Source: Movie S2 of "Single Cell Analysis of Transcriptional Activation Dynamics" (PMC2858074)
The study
The authors use human osteosarcoma U2OS cells (line 2-6-3) carrying about 200 copies of an inducible reporter transgene integrated at one site on chromosome 1. They film single living cells to ask how regulatory proteins behave at this site when transcription is induced.

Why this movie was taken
It follows a histone acetyltransferase together with the activator. Cells were transiently transfected with Cherry-tTA-ER (red), a VP16-based activator fused to an estrogen receptor hormone-binding domain so that tamoxifen controls it, and YFP-GCN5 (green), the acetyltransferase. The transgene contains tet response elements, the activator's binding sites. No panel labels are printed; from the colours, left is Cherry, middle is YFP, right is the merge. Tamoxifen (1 µM) was added just after the first time point. Spinning-disk confocal, 100x objective, stacks of 6 planes 0.5 µm apart; frames every 1.5 min for about 40 min, 29 frames. No clock or scale bar is shown.

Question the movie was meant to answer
After tamoxifen, does the distribution of the activator or of GCN5 in the cell change, where, and when does each change relative to the other?

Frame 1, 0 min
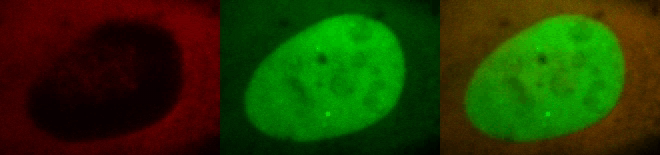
The system is a switchable gene array in one U2OS nucleus. About 200 transgene copies carry tet response elements, to which Cherry-tTA-ER can bind. In yeast, acidic activators such as VP16 bind the Tra1 subunit of SAGA (PMC5691046), a GCN5-containing complex that acetylates histones and helps open chromatin; human TRRAP is the Tra1 homolog. Without ligand, ER fusions are typically held inactive by Hsp90 chaperones; tamoxifen binding should release this activator to enter the nucleus and find the array. The experiment asks whether GCN5 arrives with it or later.

The system is still off. Cherry-tTA-ER fills the cytoplasm and is largely excluded from the nucleus: along the nuclear rim its signal is only about a tenth of that in the brightest cytoplasm beside it. The faint mottled signal over the nuclear interior may be a little leaked activator, or cytoplasm above or below the flat nucleus. No activator focus marks the array. YFP-GCN5 is already nuclear, spread through the nucleoplasm and reduced in the larger rounded regions, probably nucleoli, so the coactivator needs recruitment rather than import. A small, sharp GCN5-poor spot is low in Cherry signal too, so it probably excludes both proteins, as a vesicle pressed against the nucleus or a dense nuclear body would; nothing identifies it as the silent array. The tiny GCN5-bright specks lack activator, so they give no evidence of recruitment.

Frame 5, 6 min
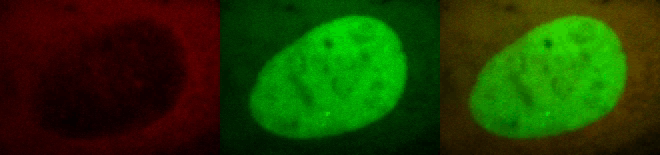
The activator is beginning to enter the nucleus, an early sign that tamoxifen is releasing Cherry-tTA-ER from cytoplasmic retention. The best evidence is the nuclear rim, where overlying haze was least at the start: its Cherry signal rises from about a tenth to about a fifth of that in the neighbouring cytoplasm by 6 min. Bleaching could contribute to the cytoplasmic loss but not to the nuclear gain. The brighter, mottled signal over the nuclear centre is weaker evidence, because it was already there before tamoxifen and the focus has drifted since about 1 min, so it probably includes cytoplasm above or below the nucleus. A gradual gain is expected if ligand must diffuse in, bind the ER domain and probably loosen its chaperone complex before importins carry the protein through nuclear pores. Most activator is still cytoplasmic.

Nuclear activator is not yet concentrated at any one site above the variation of the nucleoplasm; a faint Cherry speck in the interior at 4 to 6 min is barely above noise. YFP-GCN5 has not gathered anywhere new and remains nucleoplasmic; its brief patchy loss at about 1 min is a focus shift, since the pattern returns. The small spot lacking both proteins has moved closer to the nuclear margin, as an indenting vesicle might, while the surrounding GCN5 pattern stays in place.

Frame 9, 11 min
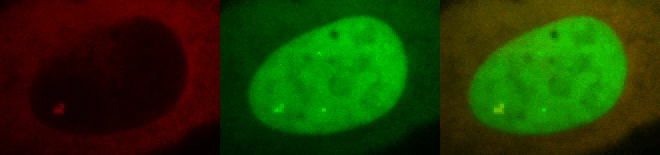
The activator has found the transgene array, and GCN5 is joining it there. A faint Cherry-tTA-ER speck appears near one end of the nucleus at 7 min, is clear by 9 min and is brighter and larger by 11 min. YFP-GCN5 is only faintly raised at the same place at 9 to 10 min and clearly concentrated by 11 min. GCN5 is therefore detected one or two frames after the activator, but this need not be a real delay: the first few GCN5 molecules would be lost in the bright nucleoplasmic pool, whereas the activator appears against a dark nucleus. This fits bound VP16 recruiting GCN5, probably within a larger complex. Bleed-through is unlikely to explain it, because the Cherry-rich cytoplasm gives only about half as much YFP as Cherry, while the array gives nearly equal amounts.

Activator is also present thinly through the rest of the nucleus. At 10 to 11 min the nuclear edge is sharp and the central haze largely gone, partly because the focus has changed, yet the rim holds about twice the Cherry signal it had before tamoxifen, roughly 0.3 of that in the neighbouring cytoplasm. Free activator is therefore still sparse, and the array's many tet sites probably capture it at low concentration. The small spot lacking both proteins lies well away from this focus, so it is not the array. The other GCN5 specks still lack activator.

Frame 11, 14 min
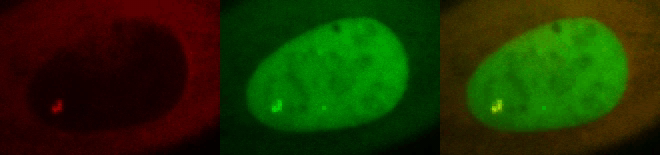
The array is loading more activator and GCN5 in parallel. Cherry-tTA-ER at the locus brightens by about half between 11 and 14 min, and YFP-GCN5 strengthens there by a similar fraction over the same frames. GCN5 gains contrast even as the nucleoplasmic pool dims by nearly a fifth. One small locus is unlikely to drain the whole nuclear pool. Steady bleaching alone fits poorly, since the pool hardly faded during the first 11 min, so a change of focus or of display scaling may add to it; none of these would raise the array relative to the pool around it. GCN5 now tracks the activator with no resolvable lag, as expected if each newly bound VP16 domain offers another docking site.

The two proteins share the same irregular, lobed outline, so GCN5 probably occupies much of the activator-bound array. The locus has not clearly expanded, so there is no evidence yet that acetylation has opened its chromatin, and acetylation itself is not reported here. Free activator remains sparse in the nucleoplasm and steady relative to the cytoplasm, which suggests that much of the activator entering the nucleus is being captured by unfilled tet sites.

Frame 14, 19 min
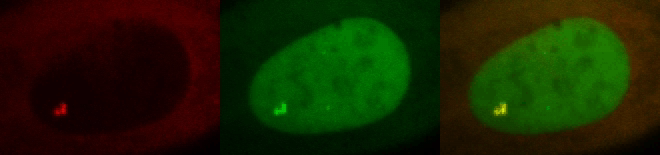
The array keeps loading activator for a few minutes and then levels off. Cherry-tTA-ER at the locus brightens by about a third between 14 and 17 min and is level at 19 min. YFP-GCN5 at the locus rises only about a tenth after 14 min, mostly by 16 min, but the nucleoplasmic pool fades by about a quarter, so the array's GCN5 excess grows from about 0.8 to 1.2 times the surrounding level. GCN5 therefore still appears to be accumulating relative to what is available. In other systems, activators and coactivators exchange at their sites within seconds to minutes, so the focus probably reflects continual binding and release, which these frames cannot resolve.

The locus changes from a compact lobed patch to a bent one, in both proteins, and looks slightly longer at 17 min but not at 19 min. Rotation, a focus change or more complete filling of the array would look similar at this size, so chromatin decondensation remains unproven.

Nucleoplasmic GCN5 and cytoplasmic activator both dim, consistent with bleaching or display scaling. Activator does not build up in the nucleoplasm relative to the cytoplasm, so entry is probably balanced by capture or export. The small spot lacking both proteins has reached the nuclear margin and now forms a notch in it, which fits a vesicle or similar body indenting the nucleus. The separate GCN5 specks remain activator-free.

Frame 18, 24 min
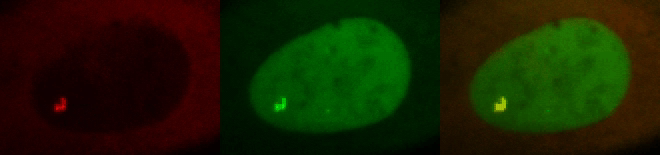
The array now holds its activator at a roughly steady level while GCN5 keeps rising slowly. Cherry-tTA-ER at the locus changes no more from 19 to 24 min than it flickers between frames. YFP-GCN5 at the locus gains roughly 15 to 20 percent while its nucleoplasmic pool fades slightly, so its excess grows from about 1.2 to 1.5 times the surrounding level. Neither protein leaves, so GCN5 remains associated with the array rather than visiting briefly at the start of induction. GCN5 could be rising without more activator if docking is slower than activator binding or if acetylated nucleosomes help retain it through its bromodomain, but this movie does not distinguish them. A little continued activator loading could also be hidden by bleaching.

The bent shape persists in both proteins through every frame, which makes a passing focus change a less likely explanation than it was at 19 min. It probably reflects how the array is folded, but it does not widen steadily, so there is still no evidence of progressive decondensation. The locus's small shift at 21 min is shared by the whole nucleus.

Activator remains sparse in the nucleoplasm, and the separate GCN5 speck still carries none, consistent with activator-dependent recruitment at the array only.

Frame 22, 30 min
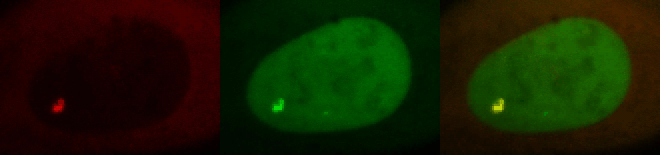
The array keeps both proteins together over the same small locus through 30 min, nearly 20 minutes after GCN5 became clearly concentrated there. Total Cherry-tTA-ER at the locus stays about level despite flicker, while YFP-GCN5 in its core creeps up further, to about 1.8 times the surrounding nucleoplasmic level in excess. Activator occupancy is therefore near a plateau, but GCN5 enrichment is not clearly finished. Small changes in outline come and go between frames, the patch being no longer at 29 and 30 min than at 24 min, and the shift at 26 min is shared by the whole nucleus. The array shows neither release of one protein before the other nor progressive unfolding, although turnover of individual molecules remains invisible.

The activator plateau need not mean that every tet site is full. If the sites were saturated while import continued, free activator should build up in the nucleoplasm, yet the nuclear Cherry signal holds at about 0.3 of that in the brightest neighbouring cytoplasm, as it has since about 10 min. Net import has probably become slow or is balanced by export or degradation, with binding and release at the array near steady state. This remains a guess.

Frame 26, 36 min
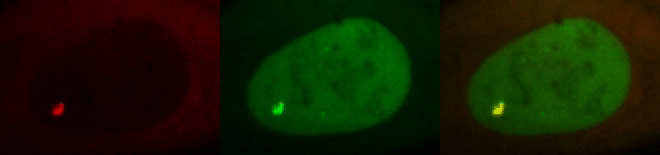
The array keeps Cherry-tTA-ER and YFP-GCN5 concentrated together from 30 to 36 min, with the activator roughly level and the GCN5 excess still edging upward, to about twice the surrounding nucleoplasmic level. The two outlines differ slightly in single frames, most at 31 min, when the nucleus also shifts, but their overlap is no worse than at other times. Movement between the two channel exposures is a likelier cause than GCN5 spreading beyond the bound activator. The array at 36 min is about the same size as at 30 min, so it neither expands nor recondenses.

GCN5 has now stayed for about 25 minutes after its clear arrival, which suggests that bound activator keeps offering docking sites even if individual molecules exchange. Because enrichment is judged against a pool that is itself fading, the rise could reflect continued recruitment or a loss of free GCN5 while the array holds its own. Persistent association does not show that GCN5 is still acetylating histones, or that the gene is being transcribed. Elsewhere, tiny GCN5 specks come and go without activator, and the nucleoplasm remains activator-poor, so the array is still the only clear site of joint accumulation.

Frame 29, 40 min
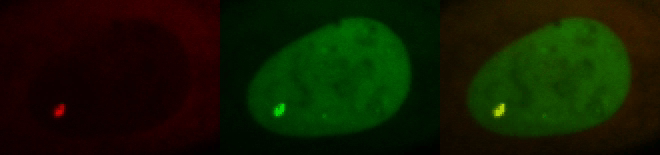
The array ends the movie with Cherry-tTA-ER and YFP-GCN5 still overlapping on one small locus through 40 min. Activator is near a plateau, and the GCN5 excess, a little over twice the surrounding nucleoplasmic level, is still at or near its highest. The slight straightening of the outline is within its earlier variation. About 30 minutes of joint occupancy has therefore brought no visible large-scale unfolding, though smaller-scale chromatin opening would be invisible here.

The order of events answers the question. After tamoxifen, activator first became visible at the array at about 7 min, and GCN5 rose there by 9 to 11 min, a gap that may only reflect the bright GCN5 background. Both then loaded quickly together; the activator levelled off at about 17 to 21 min, while GCN5 went on rising slowly relative to its pool. GCN5 was nuclear from the start, so it was redistributed locally rather than imported. This fits recruitment by VP16, but without an activator lacking that domain the movie cannot prove it. The activator's nuclear share rose early and then held at about a third of the neighbouring cytoplasmic level, so a small nuclear fraction was evidently enough to mark the array. The persistent GCN5 speck nearby still has no distinct activator focus.

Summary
The system is an inducible gene array whose activator is held mainly in the cytoplasm until tamoxifen binds its ER domain, probably loosening chaperone retention. At 0 min Cherry-tTA-ER was cytoplasmic, YFP-GCN5 was already nucleoplasmic and reduced in probable nucleoli, and no activator focus marked the array. Over the first 10 min the activator signal at the nuclear rim about doubled, from roughly 0.1 to 0.3 of the neighbouring cytoplasm, and then held there; part of the brighter signal over the nuclear centre was out-of-focus cytoplasm. Activator first became visible at one nuclear site at about 7 min and was clear by 9 min. GCN5 was faintly raised there at 9 min and clearly concentrated by 11 min. Both then loaded in parallel. Activator levelled off at about 17 to 21 min, whereas GCN5 rose more slowly to the end, its excess over the surrounding pool growing from about 1.2-fold at 19 min to 2.2-fold at 40 min. Both stayed on the same small, irregular outline, which did not progressively expand. The array's many tet sites probably capture activator at low free concentrations, and bound VP16 probably recruits GCN5 from the existing nuclear pool. Acetylation and transcription were not reported.

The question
Yes, both distributions change, and most strongly at the same nuclear site, presumably the transgene array. Activator is detected first (about 7 min, clear at 9), and GCN5 one or two frames later (faint at 9, clear at 11). They then rise together; activator reaches a plateau at about 17 to 21 min, while GCN5 enrichment continues to climb slowly through 40 min. The 0, 11 and 19 min frames show the change; 30 and 40 min show persistence. Activator moves from cytoplasm into the nucleus and onto the array, whereas GCN5 relocates within the nucleus. The movie answers where and when clearly, but the lag only partly: sampling is 1.5 min, and nucleoplasmic GCN5 could mask early recruitment, so simultaneous arrival is not excluded. One cell cannot establish typical timing.

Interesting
First, GCN5 enrichment keeps growing after activator at the array has levelled off. GCN5 may dock more slowly than activator binds, modified chromatin may help retain it, or its free pool may be falling. I am fairly sure of the rising ratio but unsure of the cause: the nucleoplasmic pool was steady for 11 min and then faded fastest as the array brightened, which simple bleaching does not predict and which frame-by-frame display scaling could exaggerate. Raw, bleach-corrected intensities and FRAP of both proteins at the array would test this.

Second, sustained GCN5 brings no visible large-scale unfolding. Its presence may be insufficient for decondensation, or opening may occur below this resolution. I am fairly sure no large expansion occurred. Marking the array independently, with acetyl-histone staining and nascent RNA detection, would test whether it is modified and active.

Third, a tiny GCN5 speck without distinct activator is present at 0 min and in later frames. It could be a GCN5-containing body, an endogenous site or an overexpression aggregate. I am fairly sure it is activator-independent but unsure of its identity. Tagging endogenous GCN5 and co-staining SAGA subunits and nuclear-body markers would help.

